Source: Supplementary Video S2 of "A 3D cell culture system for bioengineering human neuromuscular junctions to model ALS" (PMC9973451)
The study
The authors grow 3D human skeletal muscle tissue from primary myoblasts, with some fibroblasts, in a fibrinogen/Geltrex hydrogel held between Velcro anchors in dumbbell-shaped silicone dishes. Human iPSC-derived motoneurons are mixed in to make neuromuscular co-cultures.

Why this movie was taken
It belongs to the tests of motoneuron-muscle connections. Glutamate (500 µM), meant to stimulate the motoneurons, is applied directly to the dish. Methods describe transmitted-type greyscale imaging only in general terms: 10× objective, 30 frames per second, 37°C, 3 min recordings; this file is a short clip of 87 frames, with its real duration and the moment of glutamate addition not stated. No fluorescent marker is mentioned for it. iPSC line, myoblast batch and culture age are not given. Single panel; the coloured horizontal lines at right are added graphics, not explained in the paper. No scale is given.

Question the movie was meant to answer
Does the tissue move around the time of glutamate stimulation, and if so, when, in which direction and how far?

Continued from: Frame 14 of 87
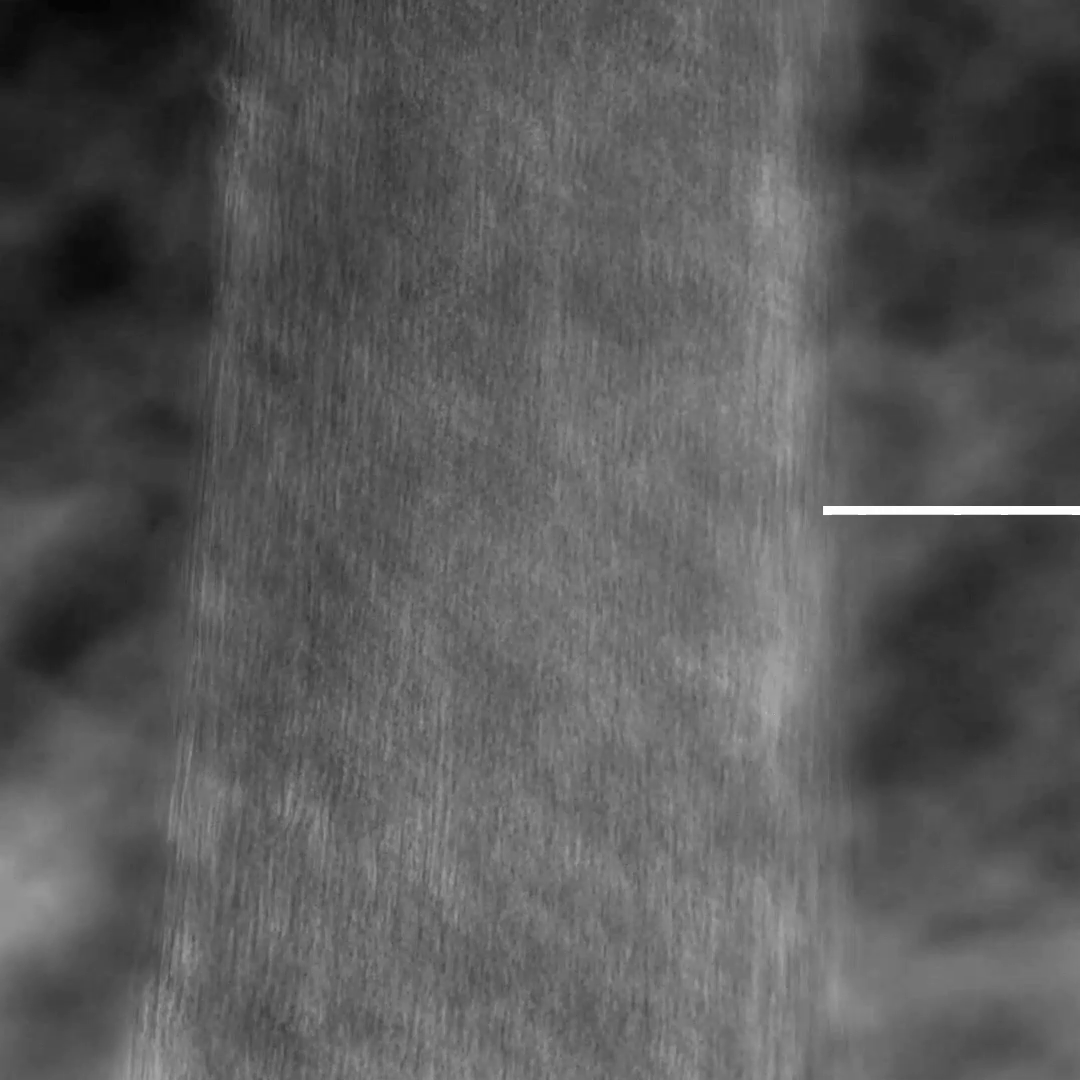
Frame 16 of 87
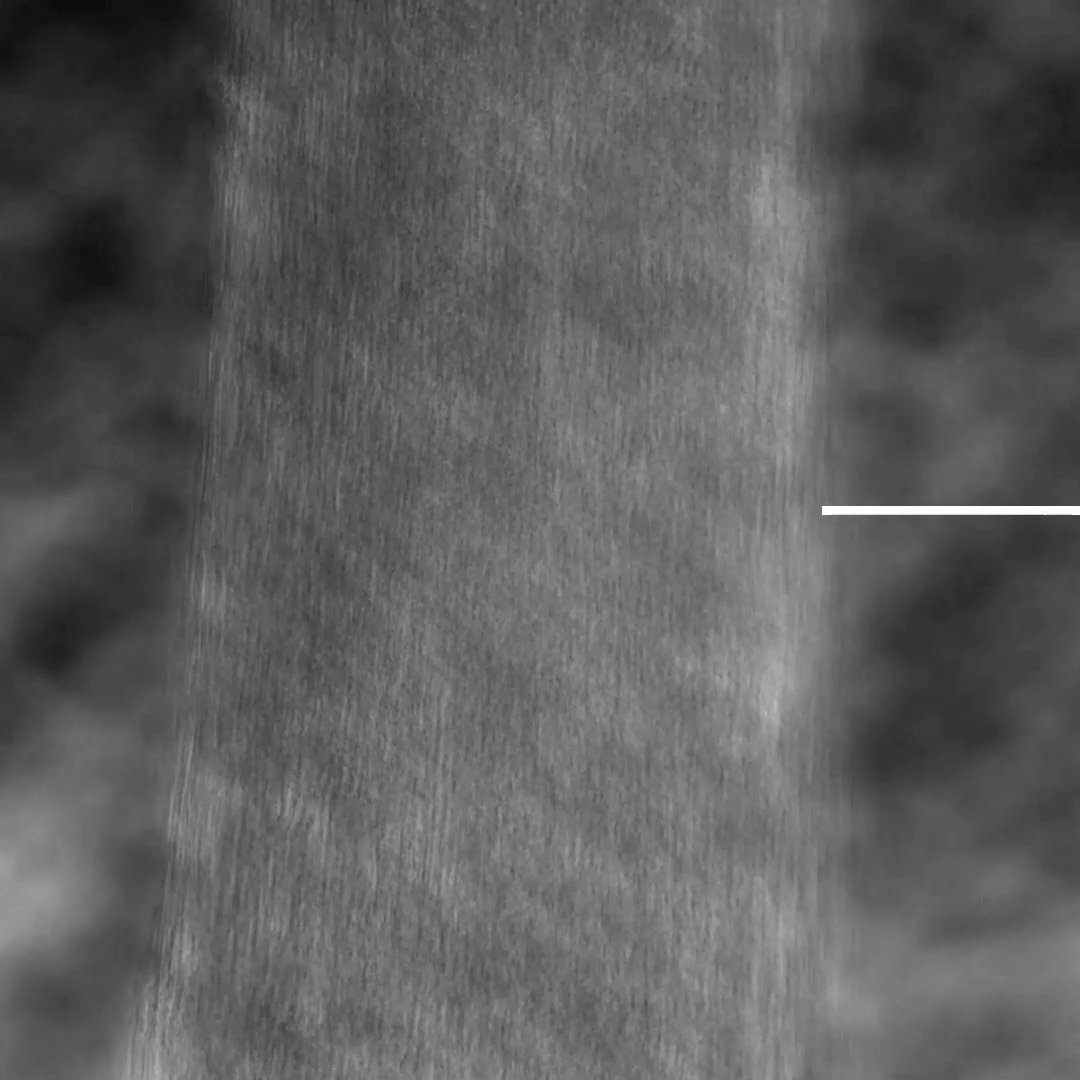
The muscle strip goes on narrowing slowly: the margin beside the added line moves inward while the opposite margin hardly shifts, bringing the loss of width since the start to roughly 0.3%. The surroundings do not make the same inward movement, so whole-field drift does not explain it. There is no twitch, and any shift along the fibre axis is still below 0.1% of the strip's width.

The clip has now run about 0.5 s at the stated rate. That is long compared with neuromuscular transmission, which takes milliseconds, but short compared with drug delivery: a small molecule such as glutamate would be expected to need several seconds to diffuse 100 µm through a watery gel. Motoneurons buried in the tissue would probably see the dose late and gradually even if it had just been added. If this first movement is a response to glutamate, it should begin with cells near the surface; slow yielding of the gel is an equally good explanation so far.

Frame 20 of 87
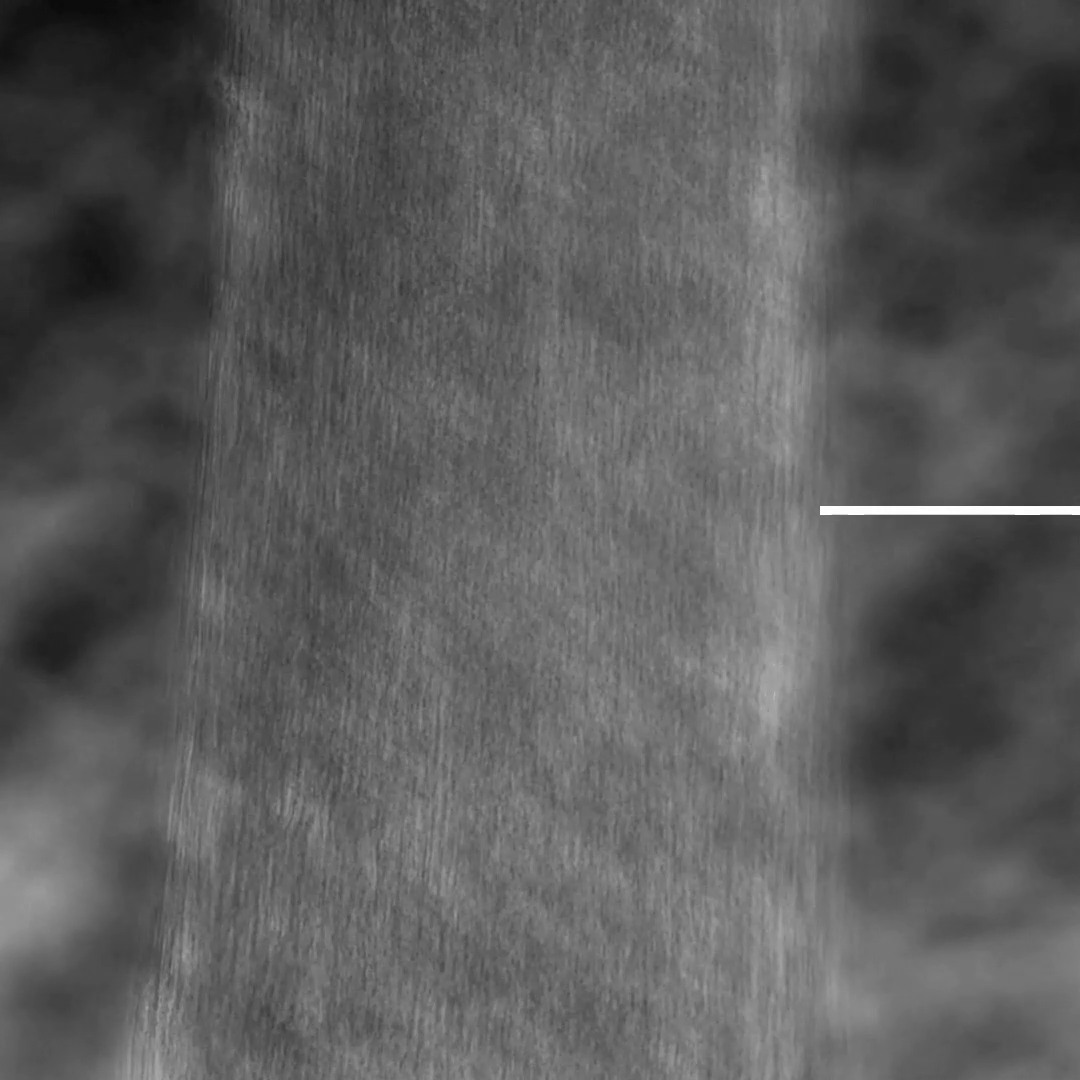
The muscle keeps narrowing without a twitch. The margin beside the added line moves inward by a further 0.1% of the strip's width, the opposite margin drifts slightly in the same direction, and the strip also begins to slip along the fibre axis, away from its wider part, by a similarly small amount. The surroundings drift a little that way too, so the axial part is less secure than the sideways part.

The interval lasts about 0.13 s at the stated frame rate, enough to show at least the rise of a typical human twitch, yet the motion stays smooth. Fibres firing out of step would add their small forces into such a steady pull, whereas a synchronous volley would give a jerk. Passive creep of the gel would look the same. Most fibres may still have low calcium, with troponin and tropomyosin keeping myosin heads off actin, and the motoneurons' part in this cannot be read from the movie.

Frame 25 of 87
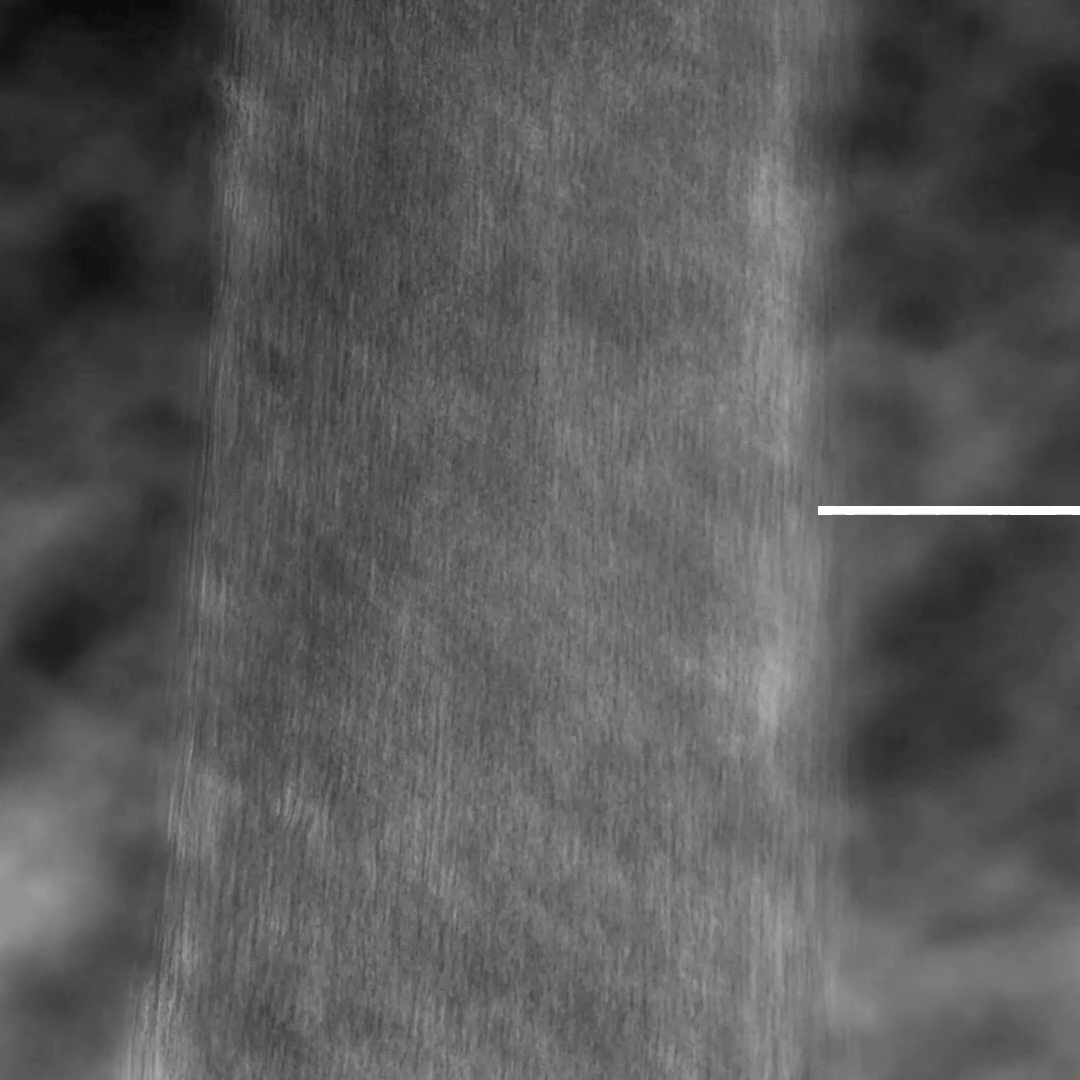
The muscle strip narrows steadily through these five steps. The margin beside the added line moves inward by nearly 0.2% of the strip's width while the opposite margin holds, and the line's tip follows it inward. The strip has now lost about 0.6% of its width. Movement along the fibre axis is almost absent here, so this stretch is changing shape more than it is being hauled toward an anchor.

A muscle that shortens at constant volume should get thicker rather than thinner, so narrowing alone is not evidence that the fibres in view are contracting. The strip could be growing deeper as it narrows, tilting slightly about its long axis, or being drawn in by tension from outside the field. The smooth, one-way course speaks against a twitch at about 0.8 s at the stated rate. Whether glutamate has reached the motoneurons remains unknown.

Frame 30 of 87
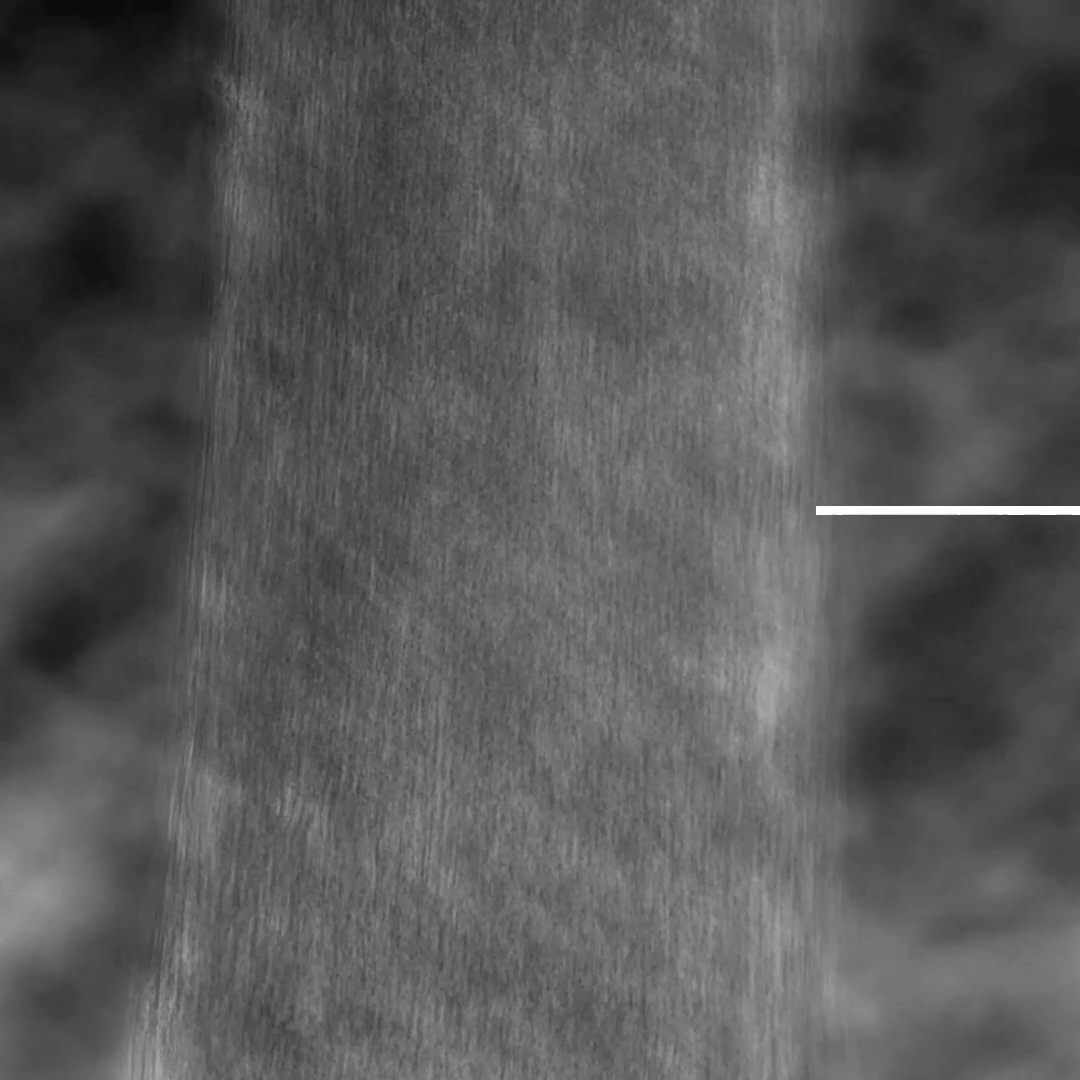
The muscle strip goes on narrowing at about the fastest rate so far, losing another 0.25% of its width in five steps to reach about 0.8% in all. Nearly all of this comes from the margin beside the added line, which moves inward; the opposite margin stays put. The streaked patch at that opposite margin, near the wider part, and the oblique streaks inside it stay close together, so no local group of fibres is visibly shearing past its neighbours.

The asymmetry could mean that fibres along one margin are taking up tension first, or that the strip is shifting sideways while it narrows. Neither needs synchronous firing, and there is no twitch or ripple over about 0.97 s at the stated rate. Cultured motoneurons and muscle fibres can be active in bursts separated by seconds, so slow or unsynchronised activity remains possible. The axial shift is still tiny, and nothing ties the movement to glutamate.

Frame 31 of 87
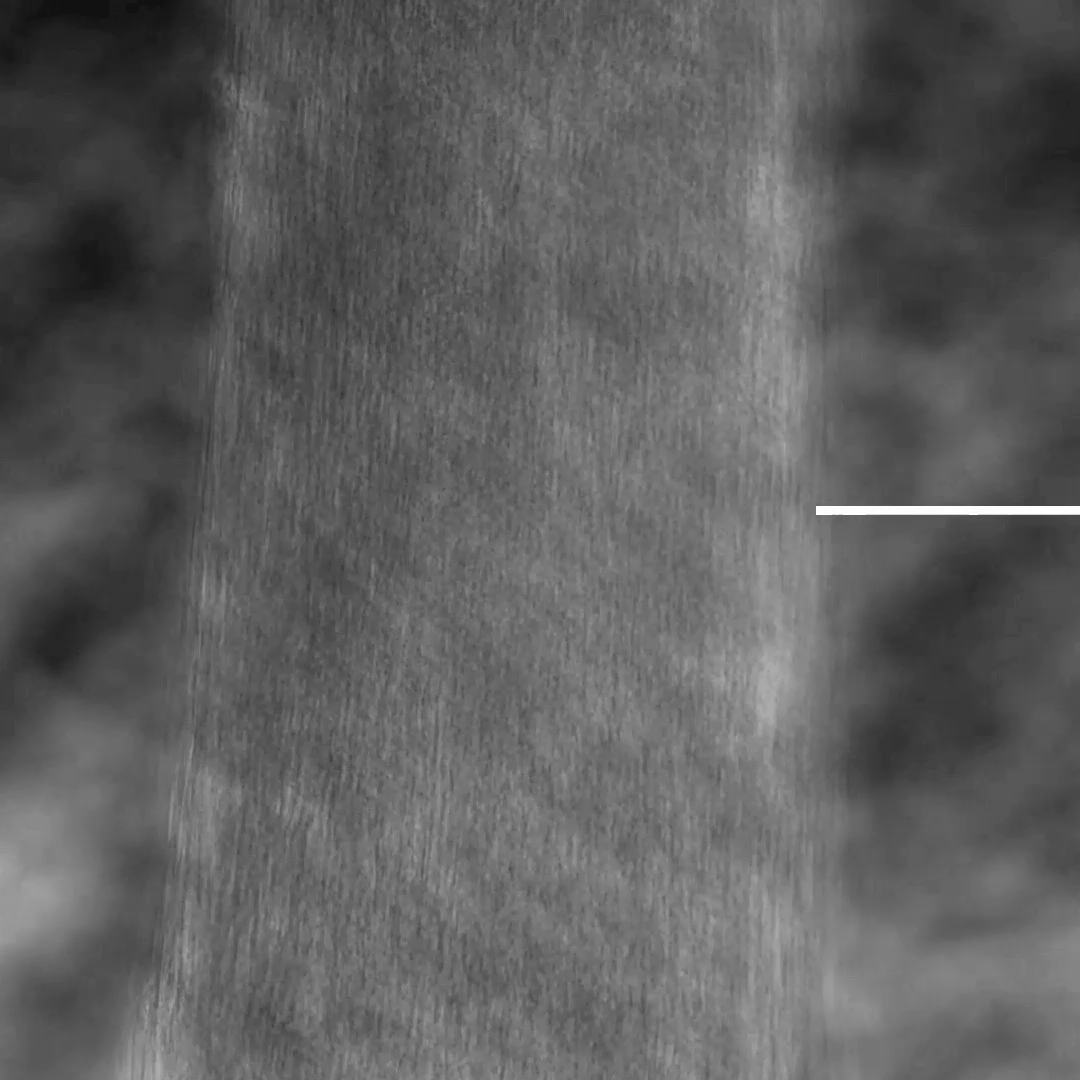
The muscle strip's slow narrowing continues through this single step at the pace of the frames before it, with the margin beside the added line easing inward and the opposite margin steady. A step of this size, under 0.1% of the strip's width, is too small to trust alone, but it follows the trend. The whole image brightens slightly at once, tissue and surroundings together, so that change is not the fibres'.

There is still no twitch at about 1.0 s at the stated rate. A fibre that fires must first take up slack in its sarcomeres, its ends and the surrounding gel before the tissue shifts lengthwise. Weak, unsynchronised activity could therefore change the strip's shape before it moves far along its axis. Passive settling of the gel would do the same, and this step tests neither the synapses nor the timing of glutamate.

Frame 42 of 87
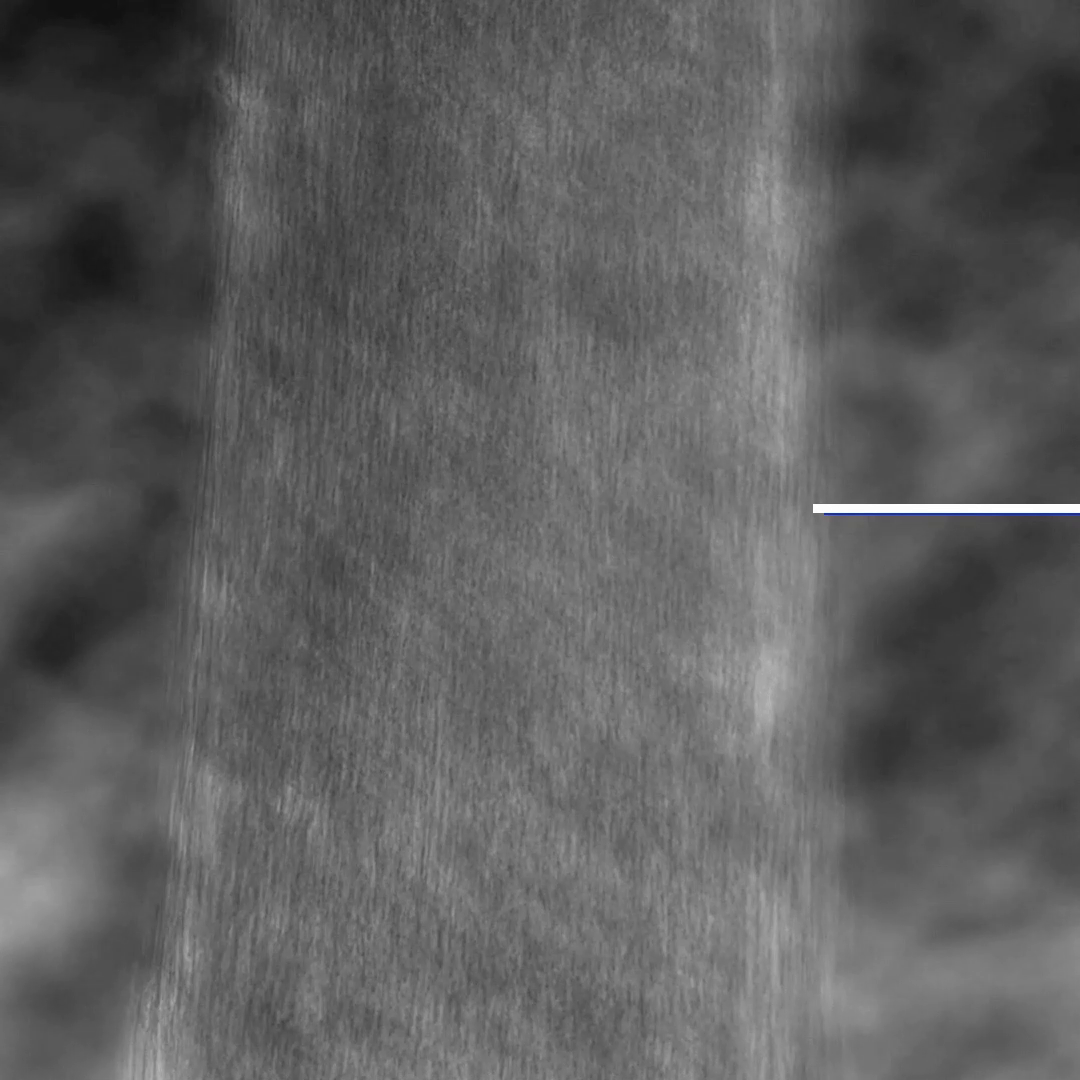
The muscle now moves clearly along the fibre axis, away from its wider part, while it goes on narrowing. The bright marginal patch, the streaks and the oblique group all shift together by about 0.3% of the strip's width over these eleven steps, and the surroundings shift far less. The margin beside the added line keeps moving inward, and the opposite margin, which had drifted slightly outward, turns and starts inward as well. The added line follows the axial shift, uncovering a second line that probably marks the starting position.

Because landmarks along the strip travel nearly the same distance, this stretch is being carried rather than shortening within the field. The pull probably comes from beyond its narrower end, where fibres outside the view may be shortening against the anchor. Passive recoil or creep of the gel remains possible. The interval is about 0.37 s at the stated rate, long enough for a human twitch to rise and partly relax, yet the motion only advances, so unsynchronised or fused activation fits better than a single twitch. No neural event is visible to connect it to glutamate.

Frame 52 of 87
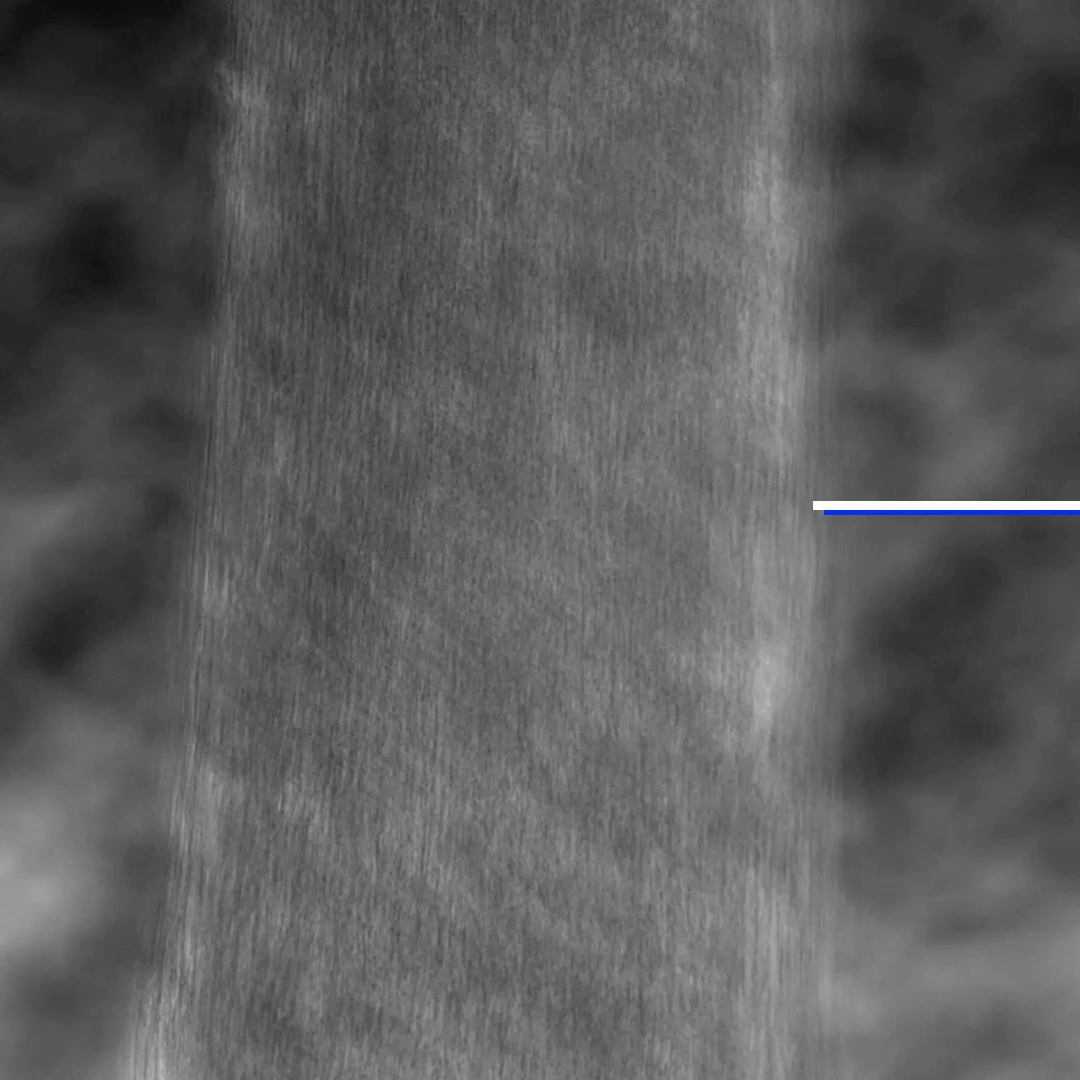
The muscle strip slides along its axis at its fastest pace so far, another 0.4% of the strip's width away from the wider part, and the added line tracks it. Both margins now move inward, the one opposite the line a little faster, and the strip has lost nearly 2% of its width since the start. The nearby surroundings hardly move, so this is tissue motion rather than dish drift.

The movement is smooth, with no step, ripple or reversal over about 0.33 s at the stated rate. Many fibres firing out of step, or a fused contraction, would pull on the elastic gel this way; a shared twitch would rise and fall. The end nearer the narrower part travels very slightly further than the wider part, so the stretch in view lengthens by about 0.1%. That is the opposite of local shortening and points to a pull from outside the field. Slow gel creep is still possible, and the movie gives no sign of when glutamate acted.

